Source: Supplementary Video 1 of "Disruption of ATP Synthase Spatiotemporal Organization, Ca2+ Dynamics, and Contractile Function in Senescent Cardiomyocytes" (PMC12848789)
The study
The authors differentiate human induced pluripotent stem cells (SFS.1 line) into cardiomyocytes, make some senescent with 50 nM doxorubicin for 96 h, and compare their mitochondria, calcium and beating with untreated cells.

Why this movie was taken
To film cytosolic calcium in live, beating cardiomyocytes loaded with two dyes: Fluo-4 (cyan, a calcium indicator) and Fura-Red (magenta, co-stained as a reference). Panel A shows one field with the transmission image (left) and without it (right). Panel B plots both signals over 20 s: thin lines are single cells, thick lines the means. Confocal, 20x dry objective, 37°C; the methods give 0.74 s per frame for about 4 min. The printed clock runs from 00:00 to 03:53, apparently min:s. Scale bars 50 µm. The caption mentions control and senescent cells, but only one field is shown and it is not labelled, so its treatment is unsure.

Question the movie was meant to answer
How do the Fluo-4 and Fura-Red signals behave over time in these cells, and does this differ between cells?

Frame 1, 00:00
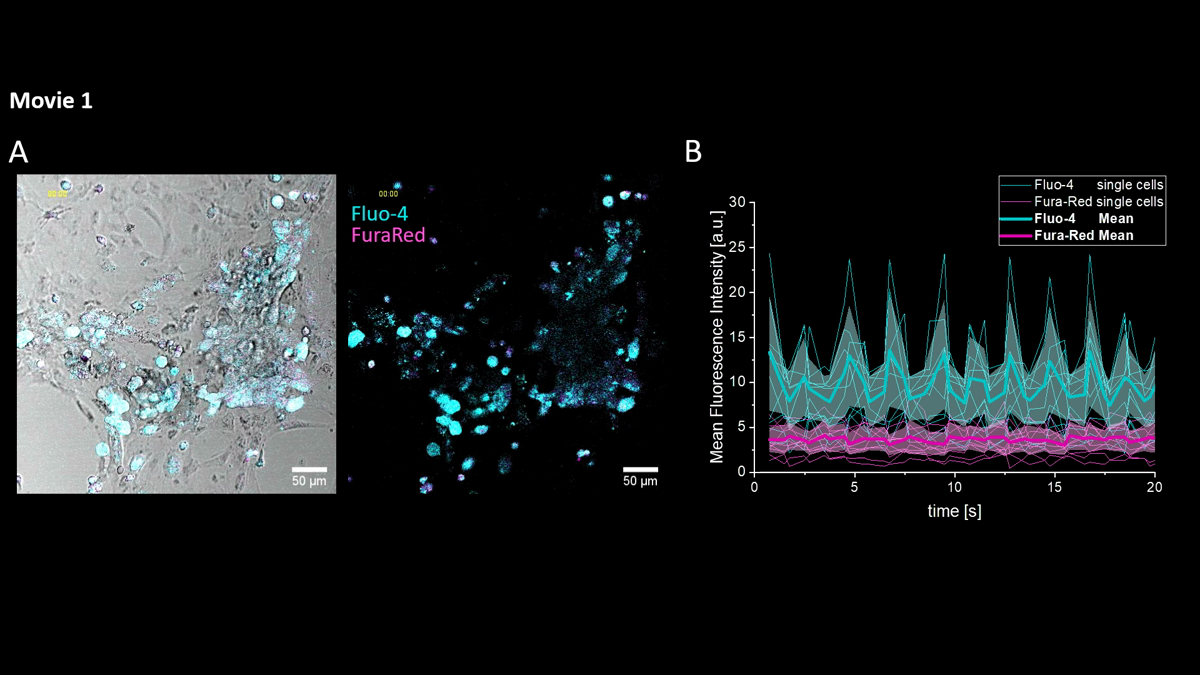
These human iPSC-derived cardiomyocytes form clustered, multilayered islands among flat, spread cells that take up little dye and are perhaps stromal-like. In a beating cardiomyocyte, each action potential opens L-type channels. The calcium that enters releases more from the sarcoplasmic reticulum through ryanodine receptors, and the rise engages troponin and shortens the myofilaments. SERCA and the sodium-calcium exchanger then clear it, using ATP directly or through the sodium gradient, so failing mitochondria could distort the cycle. Gap junctions normally synchronise neighbours. Fluo-4 brightens when it binds calcium, whereas Fura-Red typically dims under visible excitation and so helps separate calcium from loading or movement.

The large island is probably caught with its parts in different phases. Its core and lower band carry faint, grainy Fluo-4 and a clear Fura-Red tint, consistent with low cytosolic calcium between beats. Cells of its upper arm are brighter in Fluo-4 with little tint, as in a calcium transient, though uneven loading could look similar. Rounded cells at the edges and in neighbouring groups are far brighter; they are probably calcium-overloaded or injured, but heavy dye uptake is possible.

One frame cannot show beating. In the plotted record, mean Fluo-4 cycles between about 8 and 13 while Fura-Red stays near 4. The peaks fall about 2 s apart on the printed axis but about four samples apart, which at 0.74 s per sample would be nearly 3 s, so that axis is doubtful. Whether these cells are senescent is unknown.

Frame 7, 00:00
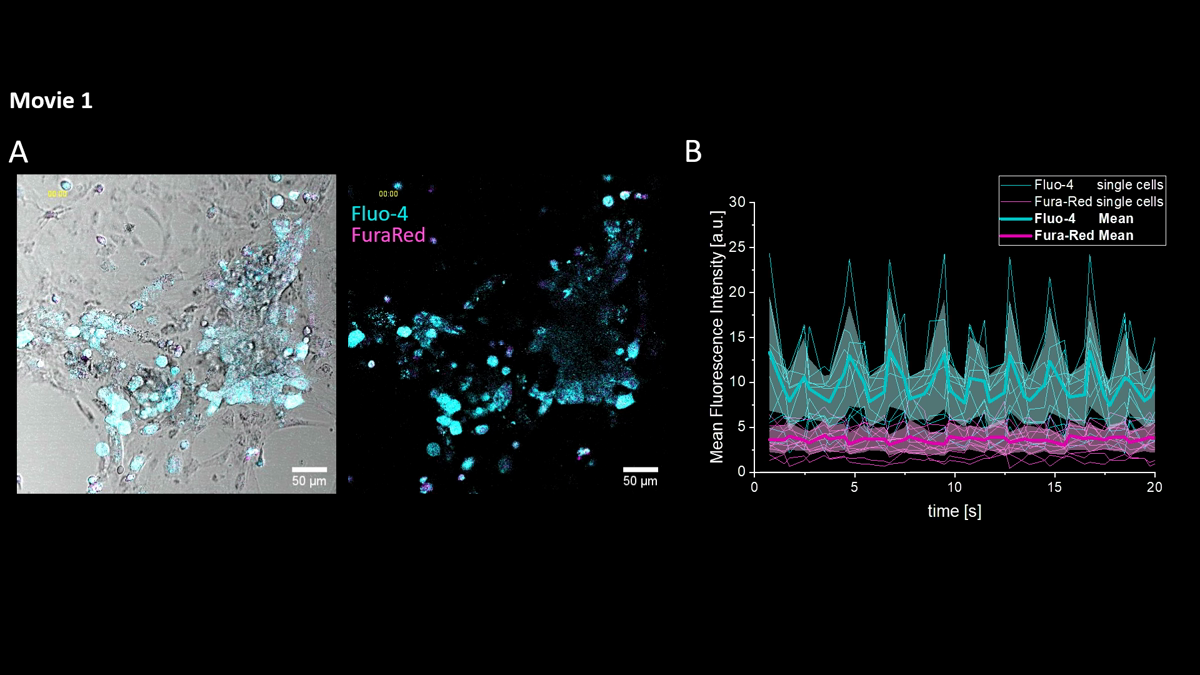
The lower part of the large island is now in a calcium transient. Within one sampling step, Fluo-4 rises by over a third along its lower band and less strongly through the core, consistent with calcium entry triggering sarcoplasmic reticulum release. Cells along that band rise together, as expected if gap junctions spread the action potential. The band's Fura-Red tint fades. Because the two dyes change in opposite directions, a real calcium rise is more likely than cells simply moving into focus.

The upper arm does the reverse: its cells lose Fluo-4 and regain Fura-Red tint, so they are already clearing calcium while the band releases it. The island therefore does not act as one synchronous unit here; the arm probably fired first.

Movement contributes too. The corner cell turns from oval to broad and angular, and the island's inner edge shifts, probably as the myofilaments pull on the tissue.

A loose cluster of dimmer cells, separate from the island, brightens in the same step, so it may be beating with it. The very bright rounded cells hardly change, consistent with sustained calcium overload or non-beating cells, though dye saturation could hide a transient.

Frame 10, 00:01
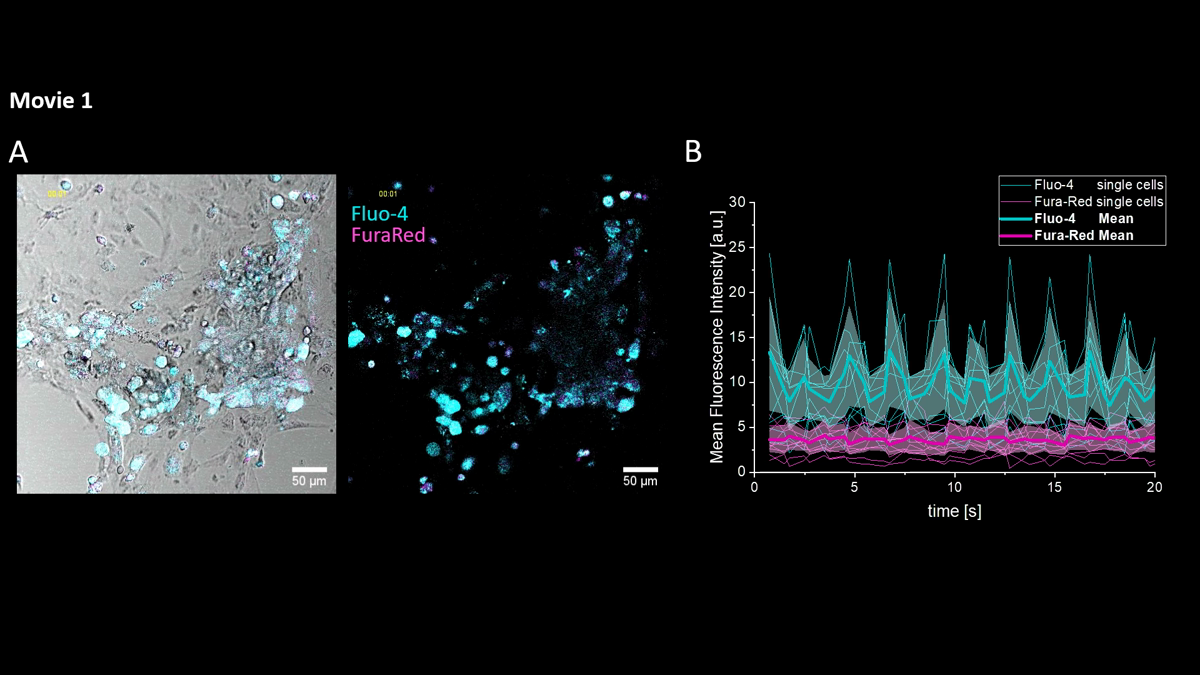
The large island is now clearing calcium and relaxing. Fluo-4 falls along its lower band while the Fura-Red tint returns there, the reverse of the previous step, so cytosolic calcium is most likely dropping. SERCA is probably refilling the sarcoplasmic reticulum while the sodium-calcium exchanger exports the rest. Other work finds the exchanger strongly expressed in iPSC-derived cardiomyocytes, and modelling suggests that their transients depend less on SERCA than adult ones do [PMC5808345].

As calcium leaves troponin, the myofilaments should let go. The corner cell accordingly draws back from broad and angular to a compact oval, and the dark gap between it and its upper neighbour reopens. This reversibility supports a beat rather than lasting damage or drift.

The core's Fluo-4 haze and the loose cluster fade as well, while the upper arm stays low, so nearly all the beating cells are now in diastole together. The brightest rounded cells again barely change. The fall takes about one sampling step, too coarse to tell whether clearance is slowed, as impaired ATP supply might cause.

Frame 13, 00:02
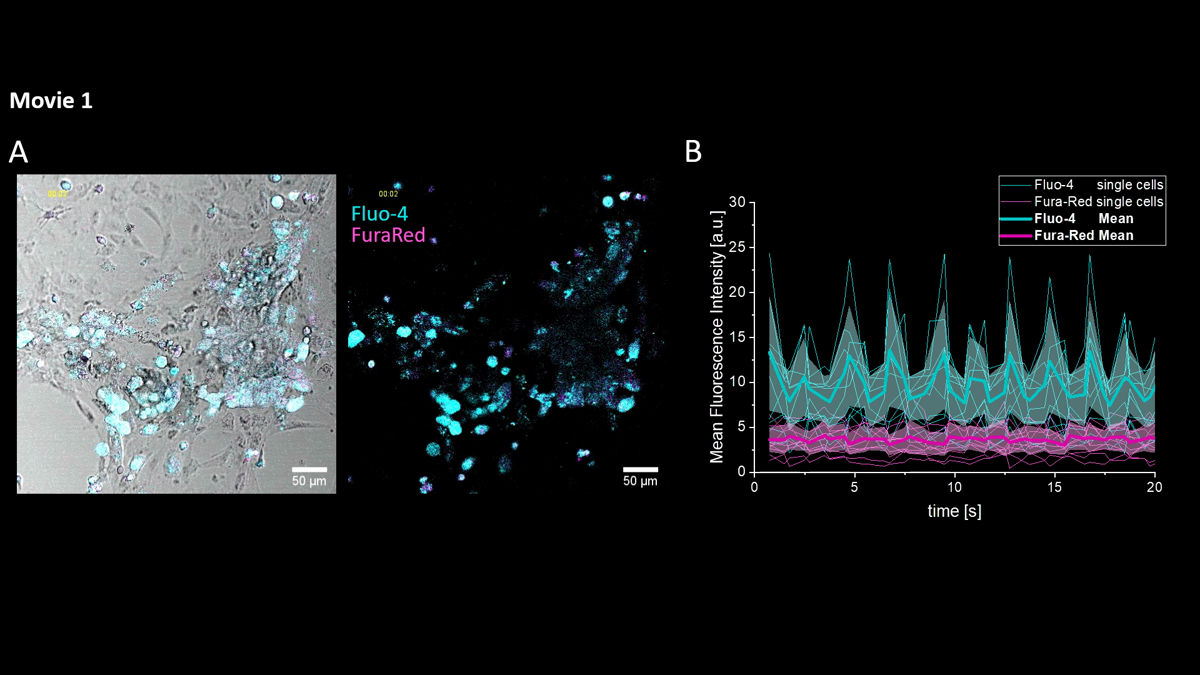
The next beat is probably beginning in the upper arm while the rest of the large island is still in diastole. The arm's upper cells gain Fluo-4 and lose some Fura-Red tint, and an oval cell there becomes bright and sharply defined, so calcium is most likely rising in them.

The lower band does not join in: its Fluo-4 stays low, it keeps its Fura-Red tint, the corner cell remains a compact oval and the dark gap above it stays open. Cytosolic calcium there is probably near its diastolic level, with SERCA and sodium-calcium exchange balancing any leak and too little calcium on troponin to sustain contraction. The core brightens only slightly.

This matches the opening of the film, when the arm was bright and the band was not. The arm may hold the cells that pace this island, although two beats cannot establish that and the arm's own movement could add to its brightening.

The very bright rounded cells keep their signal through this phase too, so they do not visibly follow the island's cycle. That still fits overload, heavy dye loading or saturation. A short transient falling between samples cannot be excluded.

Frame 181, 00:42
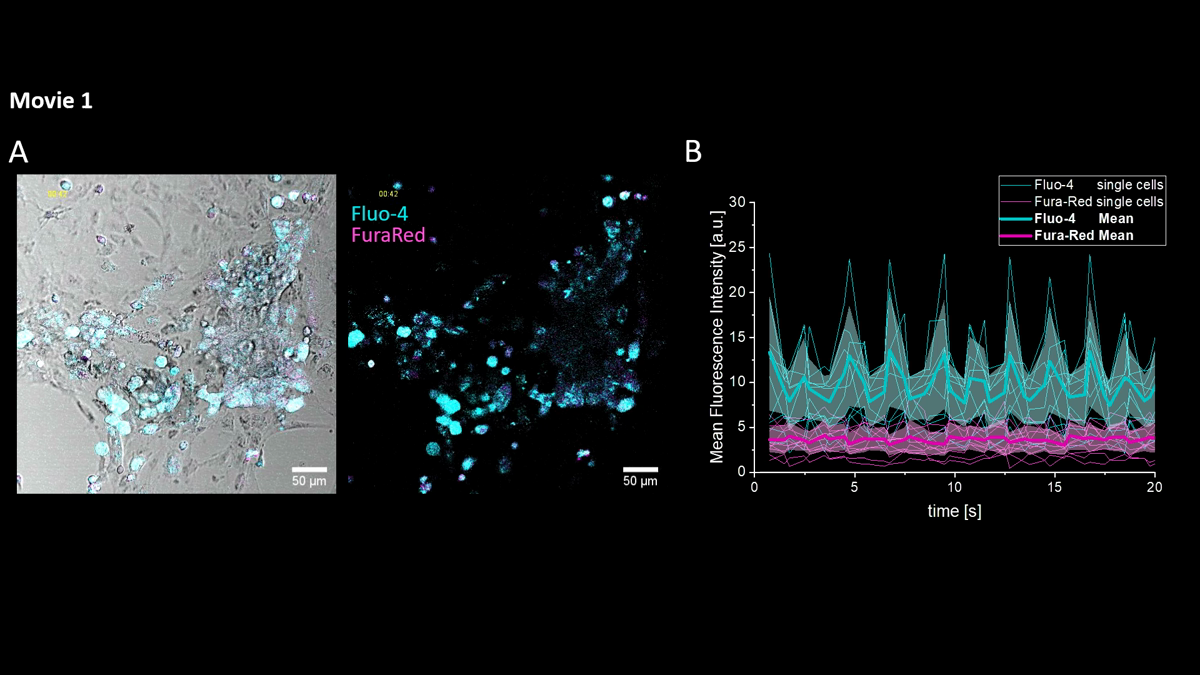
The island is still cycling calcium about 40 s later, after some 14 further beats roughly 2.9 s apart, so its cells are evidently restoring their ionic gradients between beats. In the latest cycle the upper arm brightens first. One step later Fluo-4 peaks along the lower band and through the core, the band's Fura-Red tint recedes and the corner cell broadens, while the arm is already dim. All return toward rest at the next step. The arm has thus led the band again, as in the first beats.

The loose cluster away from the island brightens in the same step as the band, so its cells are probably beating too, although some of that change could be movement.

The resting tissue looks much as it did before, with the same cell arrangement and no build-up of Fluo-4. ATP supply is therefore probably sufficient for SERCA, the sodium pump and myosin over this period, but this does not show that mitochondria are healthy, since glycolysis could contribute.

The brightest rounded cells persist without spreading their signal to neighbours. Because they keep the dye, their membranes are probably largely intact, which makes outright rupture less likely than stable overload or heavy loading.

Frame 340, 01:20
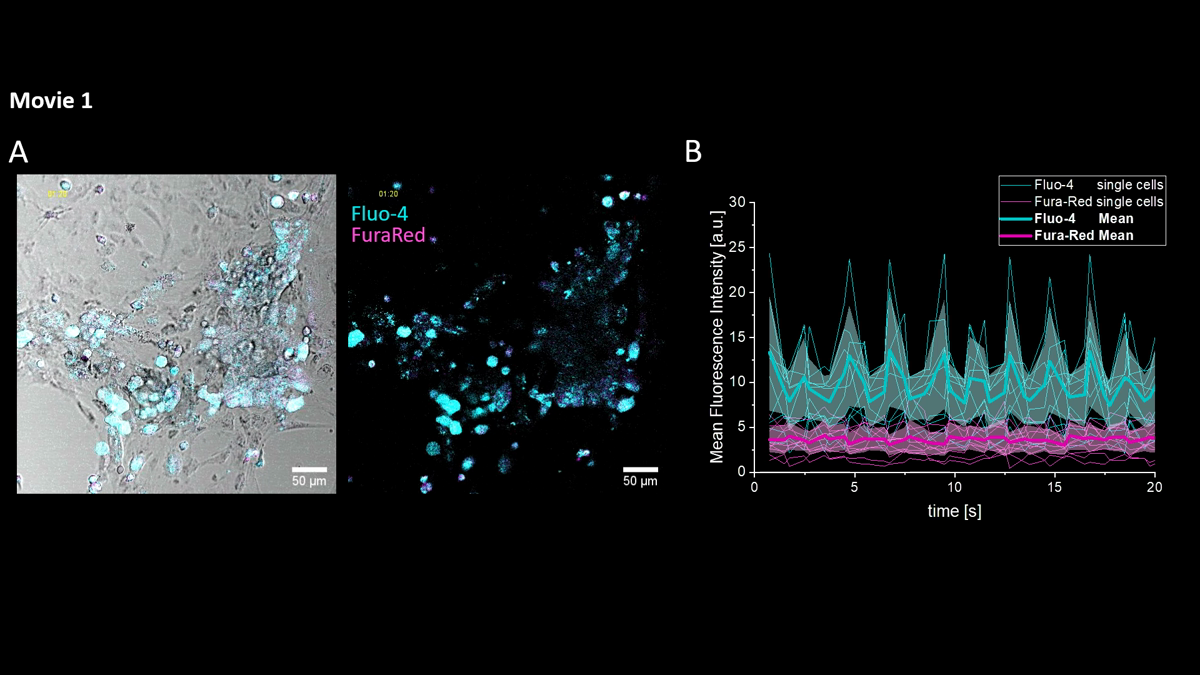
The cardiomyocytes are still beating more than a minute in, with no visible run-down and about 2.7 s between beats over the last 40 s. In the latest cycle the upper arm brightens first; one step later Fluo-4 peaks in the lower band as its Fura-Red tint fades, and by the step after that both are back near rest. This opposite dye behaviour supports renewed calcium release and clearance by the sarcoplasmic reticulum.

The oval cell in the upper arm becomes distinct with that first rise, so its appearance most likely reports the arm's own calcium transient. A neighbouring cell with a speckled rim, just below the arm, does the opposite: it loses both dyes together as the arm brightens and regains both by the band's peak. A shared loss of both dyes points to contraction carrying it out of focus.

The loose cluster away from the island again brightens with the band. Conducting cells may link the two groups electrically, but single shared cycles at this sampling rate cannot exclude independent pacing. The brightest rounded cells still show no clear transient.

Between beats, the tissue keeps its arrangement and low Fluo-4, so calcium export apparently keeps pace with entry. Whether this tissue is control or senescent remains unknown.

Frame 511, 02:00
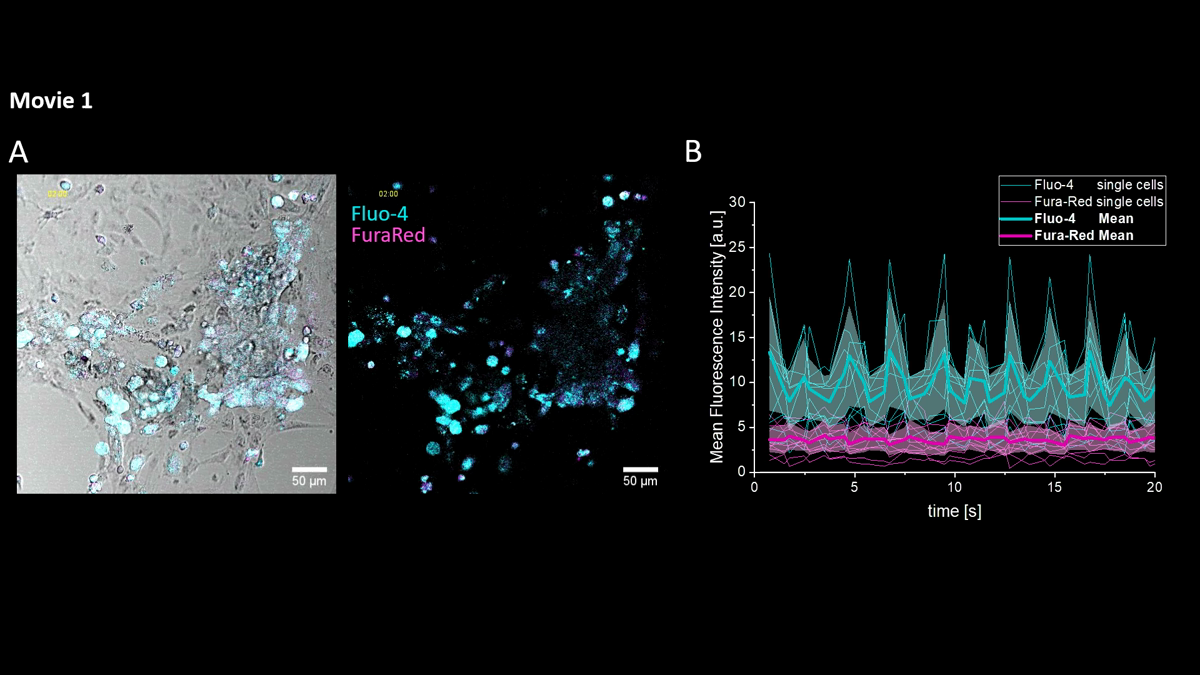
The cardiomyocytes are still cycling calcium at two minutes, and their resting state has barely changed over 40 s. In the latest cycle the upper arm and upper core brighten first. One step later the lower band peaks as its Fura-Red tint fades and the corner cell broadens. Dyes and shape recover by the following step, so release, clearance and relaxation remain coupled with no clear slowing at this sampling rate.

The order is the same as in the earlier beats, which makes a chance of sampling less likely. Line-by-line scanning can shift the timing of arm and band by no more than about 0.3 s, and only if the scan runs from band to arm, so it does not easily account for a whole step. A slow spread of activity, or a separate delay between weakly coupled regions, now has to be considered.

The loose cluster away from the island brightens again at the band's peak, which strengthens the case that it is linked to it. By contrast, the Fura-Red-rich crescent cell beside the brightest rounded cells keeps its tint.

The speckled-rim cell below the arm again fades in both dyes as the arm fires and returns as the band peaks, so tissue there moves with each beat. The brightest rounded cells stay steady, giving no sign that overload is spreading.

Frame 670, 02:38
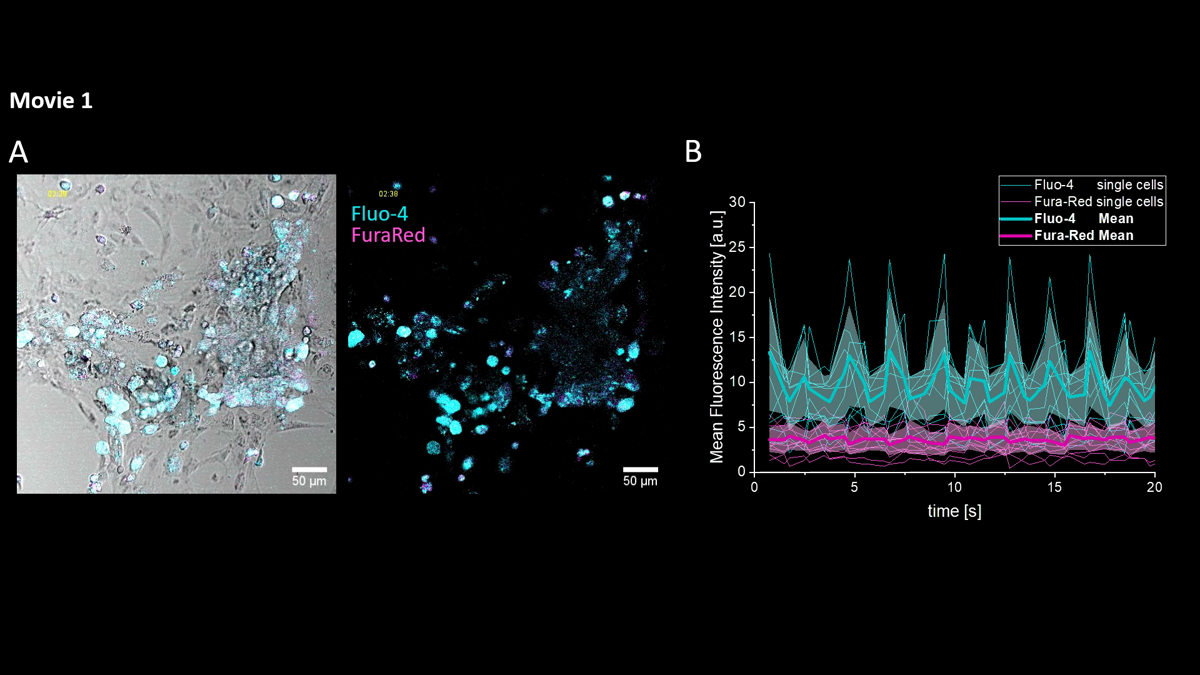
The large island is still releasing and clearing calcium after more than two and a half minutes, with little change in its resting arrangement or Fluo-4. Beats have spread slightly, to about 3.1 s apart over the last 40 s, but they do not weaken. The upper arm brightens first, the upper core next, and then the lower band peaks as its Fura-Red tint fades; the tint returns by rest.

The repeated order shows real regional timing. A lag of much of a second over about 180 µm is far too slow for ordinary conduction, since iPSC-cardiomyocyte sheets elsewhere carry calcium waves at roughly 10-30 cm/s [PMC13349655] and would cross that distance in about 1-2 ms. Unusually weak coupling, relay through poorly excitable cells or a slow calcium wave are possible causes. Scan timing is too small to explain it all, though contraction may distort the measured delay.

The corner cell is broad and angular while Fluo-4 in the neighbouring band is high, and compact again once the band is back at rest, so its deformation follows the band's calcium closely.

The loose cluster away from the island brightens with the band's peak again, further supporting a link. The brightest rounded cells remain steady.

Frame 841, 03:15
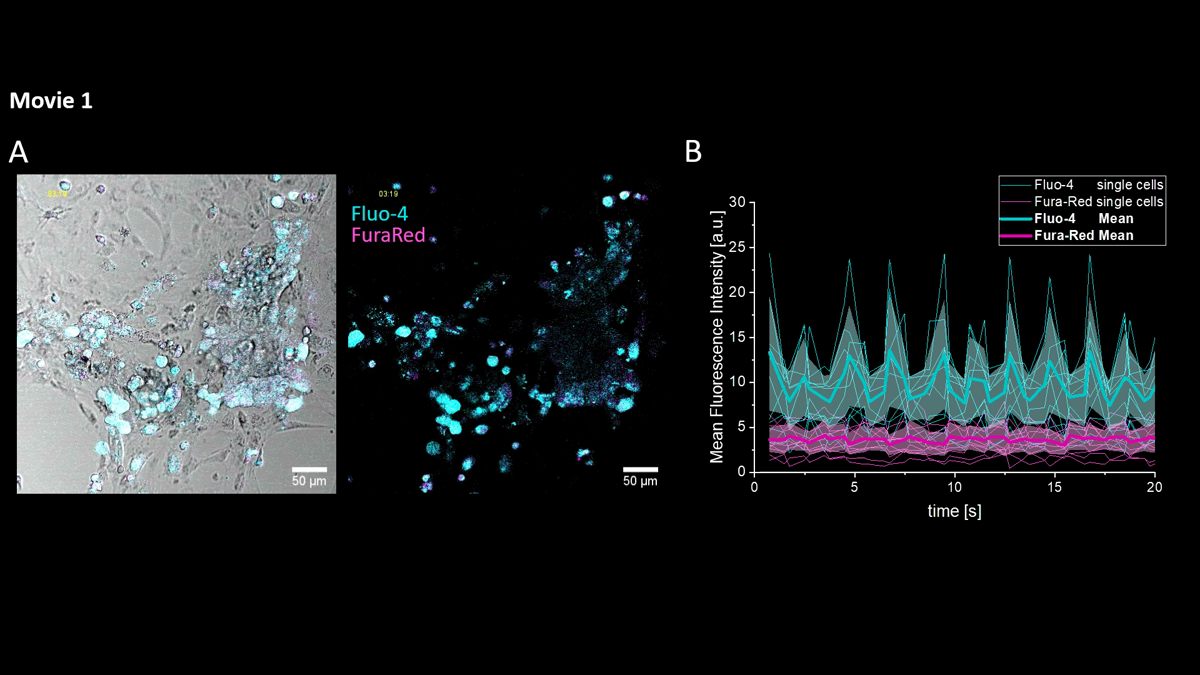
The cardiomyocytes are still releasing and clearing calcium after more than three minutes (printed clock 03:19), and the resting island looks almost as it did 40 s earlier. In this beat the core and lower band rise together in Fluo-4 within one sampling step, as the band's Fura-Red tint fades. The corner cell turns broad and angular at that same peak, and its shape and both dyes then return toward rest within about a second.

The upper arm has again gone first. Its oval cell and its neighbours brighten one step earlier, while core and band are still at rest, and are dim by the time the band peaks. The main delay in this beat therefore lies between the arm and the rest of the island, while core and band release nearly together, as expected for cells well coupled through gap junctions. A weakly coupled junction between arm and core would fit, but is a guess.

The loose cluster away from the island brightens only weakly here, so its link to the island may be inconsistent. The Fura-Red-rich crescent cell keeps its tint, and the brightest rounded cells remain steady. Calcium handling therefore differs between cells, but with treatment unknown, senescence cannot be given as the reason.

